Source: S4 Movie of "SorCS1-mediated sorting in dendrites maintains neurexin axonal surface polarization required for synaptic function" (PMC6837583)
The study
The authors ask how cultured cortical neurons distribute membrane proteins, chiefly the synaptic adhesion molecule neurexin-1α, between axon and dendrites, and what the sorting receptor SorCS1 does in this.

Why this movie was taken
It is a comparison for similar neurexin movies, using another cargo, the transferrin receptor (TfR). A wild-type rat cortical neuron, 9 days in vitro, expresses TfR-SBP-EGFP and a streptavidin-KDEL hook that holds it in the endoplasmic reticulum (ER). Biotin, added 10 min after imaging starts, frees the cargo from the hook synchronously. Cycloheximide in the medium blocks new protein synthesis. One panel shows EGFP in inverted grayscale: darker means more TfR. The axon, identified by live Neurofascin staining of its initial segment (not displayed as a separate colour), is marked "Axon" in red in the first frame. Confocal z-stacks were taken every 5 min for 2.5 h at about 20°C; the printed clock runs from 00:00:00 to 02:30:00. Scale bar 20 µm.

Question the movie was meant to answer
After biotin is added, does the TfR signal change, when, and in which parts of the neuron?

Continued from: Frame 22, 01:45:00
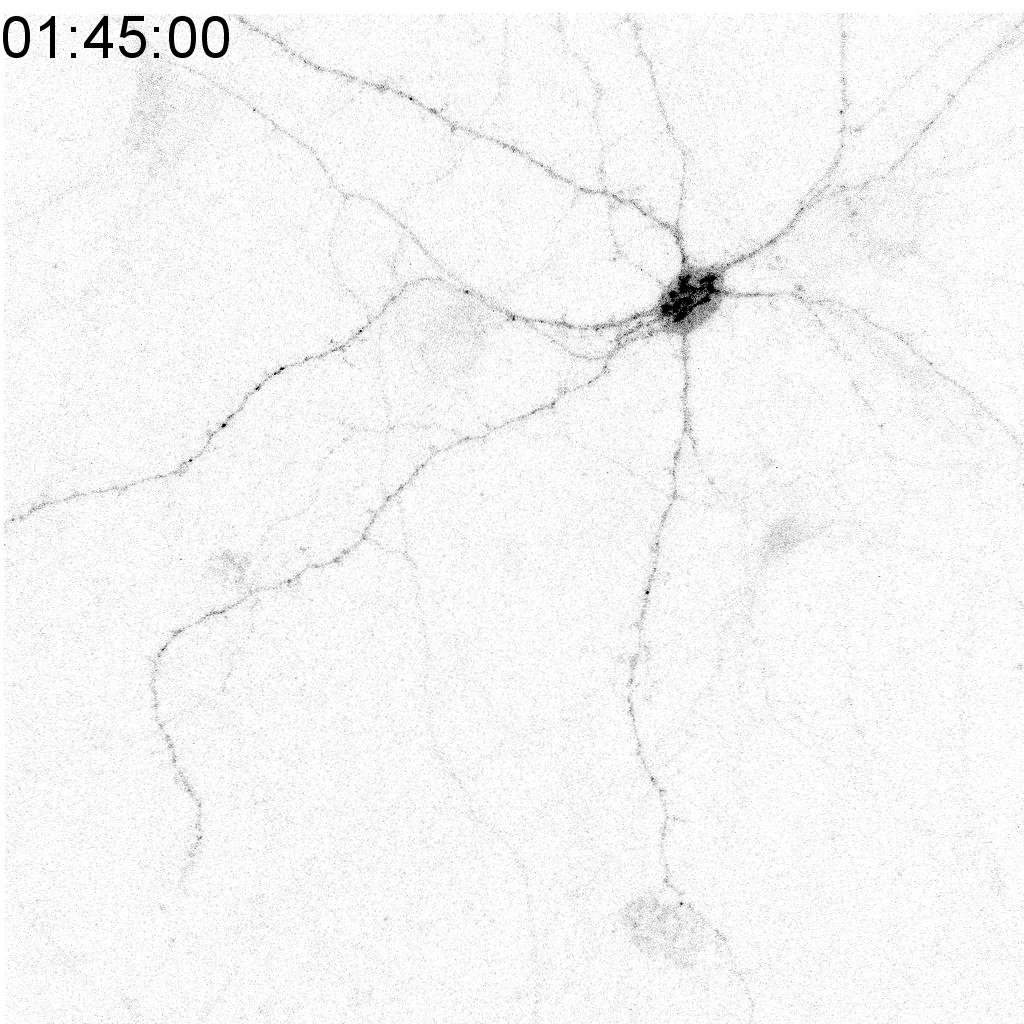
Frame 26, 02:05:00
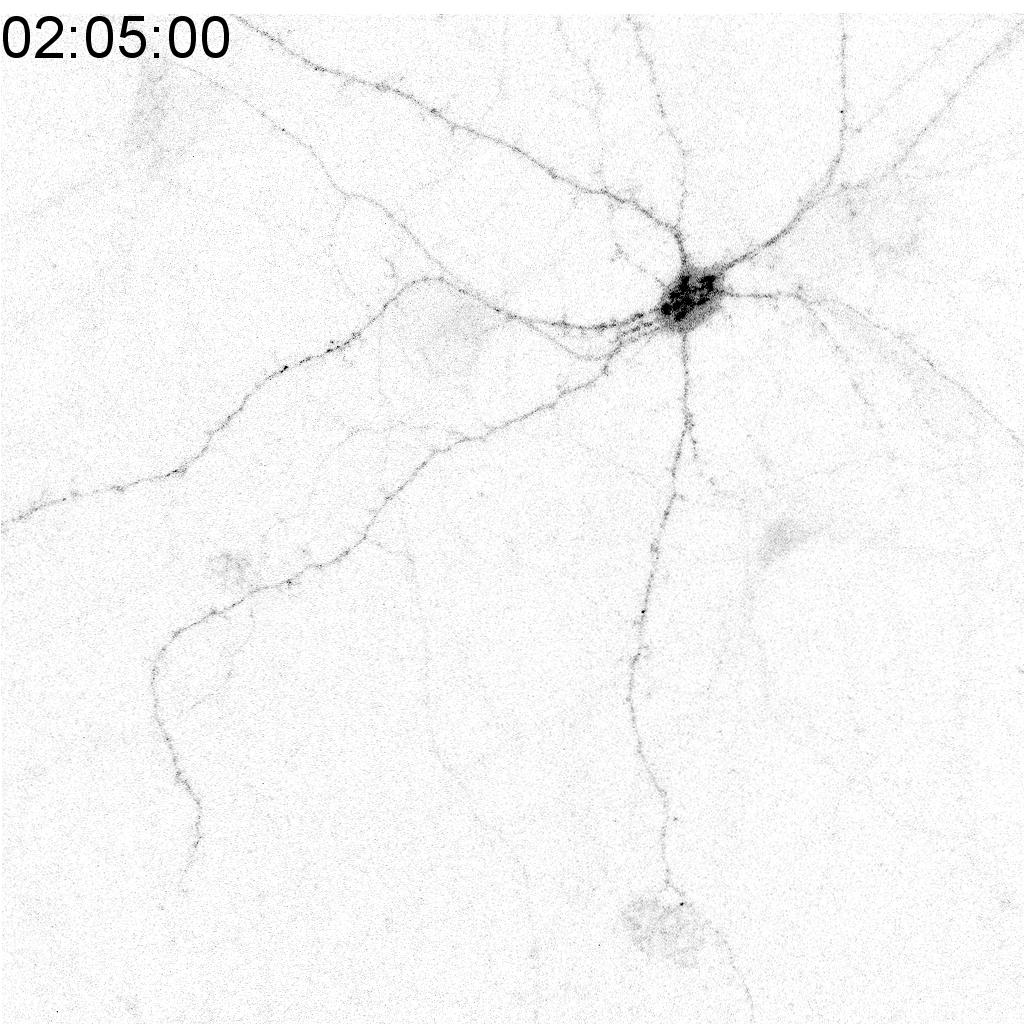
The neuron appears to be adding TfR slowly to its proximal dendrites. Shafts near the soma gain slight signal and short protrusions stand out more clearly, one with a branched tip, while neighbouring cells stay level. Receptor spreading into plasma membrane or small endosomes would explain this, although the protrusions may also be changing shape. The saturated Golgi area shrinks by about a tenth over these 20 min, as expected if the Golgi is slowly losing cargo.

The punctum in the descending dendrite does not continue toward the soma. After 105 min a spot lies about 4 µm farther out and then stays nearly in place, so my slow inward-transport reading does not hold beyond that point. It is probably a paused or back-and-forth endosome. Farther along, another spot near a neighbouring cell stays put throughout. In the long dendrite, puncta shift among several sites and the strongest tend to lie closer to the soma than before, suggesting mobile carriers more than one fixed endosome.

The thin process, probably the axon, shows a sharp punctum about 100 µm from the soma at 110 min and again at 125 min, with no clear spot there between. Occasional TfR carriers therefore seem to enter it, but they are few and its faint shaft gains no signal.

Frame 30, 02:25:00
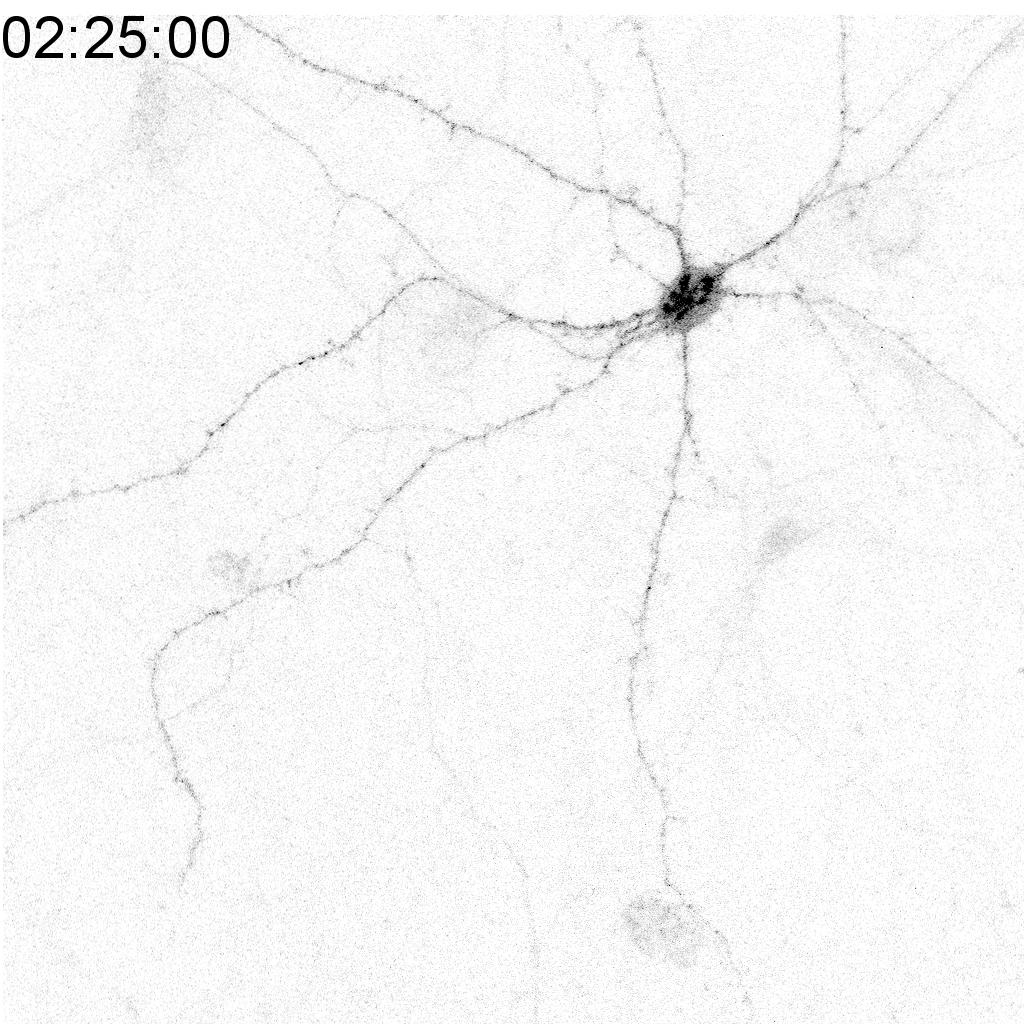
The neuron stays in its slow trafficking phase: TfR carriers shift locally in the dendrites while the somatodendritic pattern holds. Proximal shafts and short protrusions keep roughly the same signal, so the slight gain I described at 125 min has not clearly continued. The saturated Golgi area stays slightly smaller than at 125 min while neighbouring cells stay level, which fits slow export, though focus within the stack could add to it.

In the descending dendrite, a punctum stays nearly in place until 135 min, lies about 6 µm closer to the soma at 140 min, then pauses. If this is one endosome, motor-driven runs are probably separated by long stops. The spot near the neighbouring cell is gone from 130 min, so it too was temporary. The long dendrite keeps strong puncta about 65-85 µm from the soma, but their spacing changes.

The thin process, probably the axon, keeps its punctum in the same place at 130 min as at 125 min, so that carrier paused for at least one interval. A weaker spot lies about 13 µm farther out at 135 min, and none is clear afterwards. Entry is therefore sparse, and no puncta build up there as in the dendrites.

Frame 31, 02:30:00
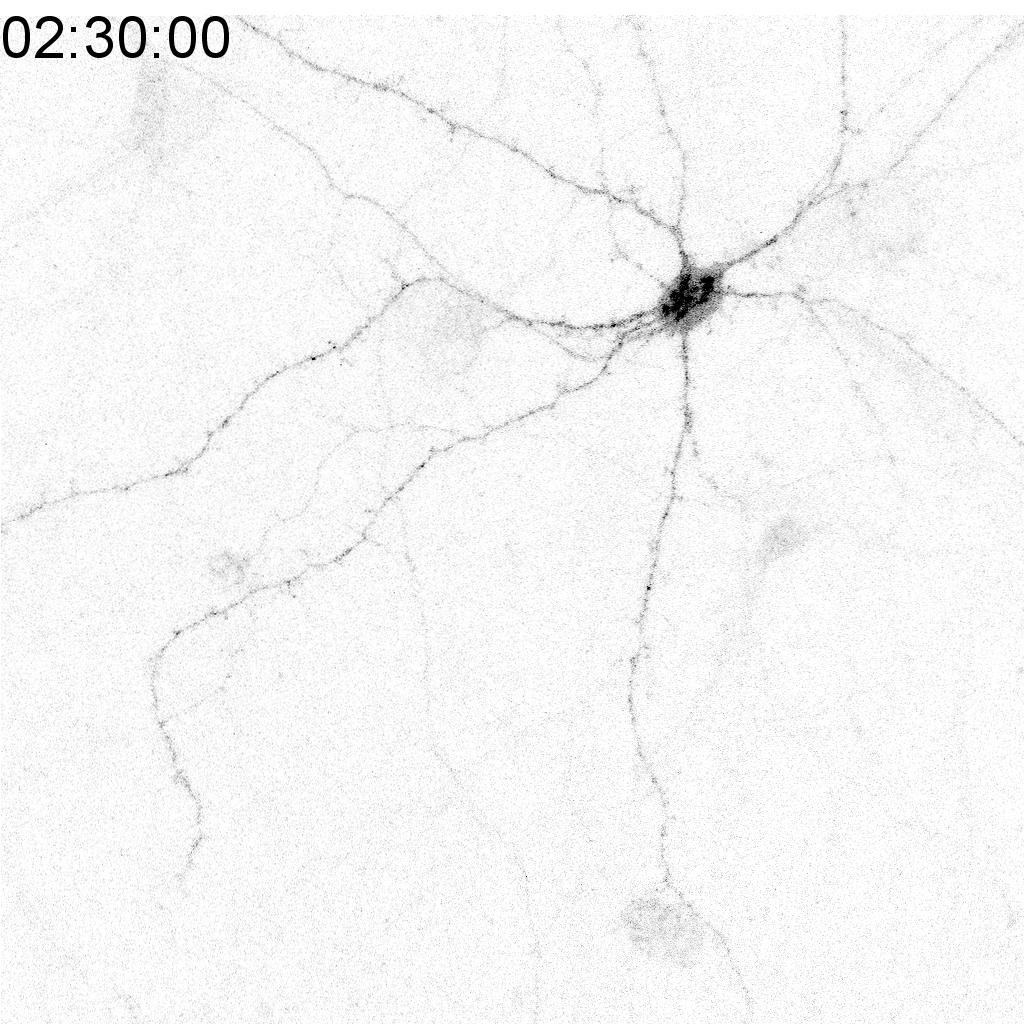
The neuron ends the recording still in its slow phase, with TfR carriers moving locally in the dendrites and no new wave of export. The Golgi clumps keep the same convoluted form as 5 min ago. Over the last hour, however, their saturated area has fallen by about a quarter while neighbouring cells stayed level, so slow export is likely.

In the long dendrite, two dark puncta now lie a few micrometres closer to the soma than the pair seen 5 min earlier, and a spot farther out has faded. Short inward runs of endosomes would explain this, but identity across frames is unproven. The strong punctum in the descending dendrite stays put, as expected of a paused endosome. Proximal shafts and protrusions hold their signal.

The thin process, probably the axon, carries no clear punctum. Overall, TfR left the ER within about 10 min of biotin and concentrated in the Golgi. Later, proximal dendrites and their protrusions gained modest signal while far dendritic shafts faded. The probable axon received only occasional puncta and no gain along its shaft. Much TfR remains in the Golgi at about 20°C, so the movie supports dendritic preference without proving axonal exclusion.

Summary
The neuron stores TfR in an ER that extends from the soma into its neurites, and biotin frees this pool into the secretory pathway. At 0 min, TfR fills the soma and runs smoothly along the neurites. By 20 min, puncta stud the dendrites, probably local ER exit sites and ER-Golgi intermediates. From 25 to 35 min, somatic TfR gathers into a convoluted cluster, almost certainly Golgi, as the surrounding cytoplasm pales. Proximal shafts fade until about 45 min, as expected of a draining ER.

The further paling at 50-60 min and recovery at 65 min are shared by neighbouring cells, so they mostly reflect detection, not a lull followed by export. Measured against those neighbours, a real but modest change follows: from 65-85 to 125-150 min, dendritic shafts within 25 µm of the soma gain about 15-30% and short protrusions gain slightly more in proportion, while shafts beyond 75 µm lose about 10-20%. Meanwhile the saturated Golgi area shrinks by about a quarter after 95 min. With synthesis blocked, slow Golgi export into nearby membrane and endosomes is the likely cause. Carriers returning from far dendrites could also contribute. Dendritic puncta continue to the end.

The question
The movie answers this partly. TfR does change after biotin: dendritic puncta appear by 20 min, within 10 min of biotin, and the somatic Golgi fills at 25-35 min. Proximal dendrites and protrusions then gain signal modestly between about 70 and 125 min, best seen by comparing 65-85 with 125-150 min; 45-60 min is a poor baseline because detection dips.

The thin process beside the label, probably the axon, leaves with the left-hand bundle of neurites and crosses the long dendrite. Its shaft stays faint and level throughout. Single clear puncta lie about 100-110 µm along it at 105, 110, 125 and 130 min, the last two in the same place, and a weaker one slightly farther out at 135 min. Entry is sparse but not zero. In the companion neurexin-1α movie, the axon carries about 5-10 puncta per frame from 100 min, so this axonal poverty is not simply because the recording is too short; expression and display may differ between cells. Dendritic preference is supported; complete axonal exclusion is not.

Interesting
1. Puncta appear far along dendrites before the somatic Golgi forms its sharp cluster. Dendrites may load cargo locally: in cortical neurons, the glutamate receptor GluA1 released from the ER enters nearby dendritic ER-Golgi intermediates and stalls there at 20°C (PMC5624785). I am fairly confident of the order, less of the cause. Co-imaging Sec31 and ERGIC-53 every few seconds would test it.

2. In the long dendrite, the strongest puncta lie mostly about 107-109 µm from the soma at 65-100 min, about 90 µm at 105-120 min and about 78 µm at 125-150 min, while the far shaft fades. This suggests slow net inward traffic, perhaps of ER-derived carriers or endosomes, but it is one dendrite and identities are unproven. Confidence is moderate for the shift, low for the cause. Rab11, EEA1 and ERGIC-53 markers with fast tracking would distinguish these.

3. Short dendritic protrusions are more distinct at 115-150 min than at 65-80 min, beyond any change in neighbouring cells. TfR may be reaching the membrane or endosomes of filopodia or young spines, or the protrusions may be growing. Confidence is moderate for the change, low for the cause. A membrane fill would control for shape, and surface anti-GFP labelling or a pH-sensitive tag would show delivery.

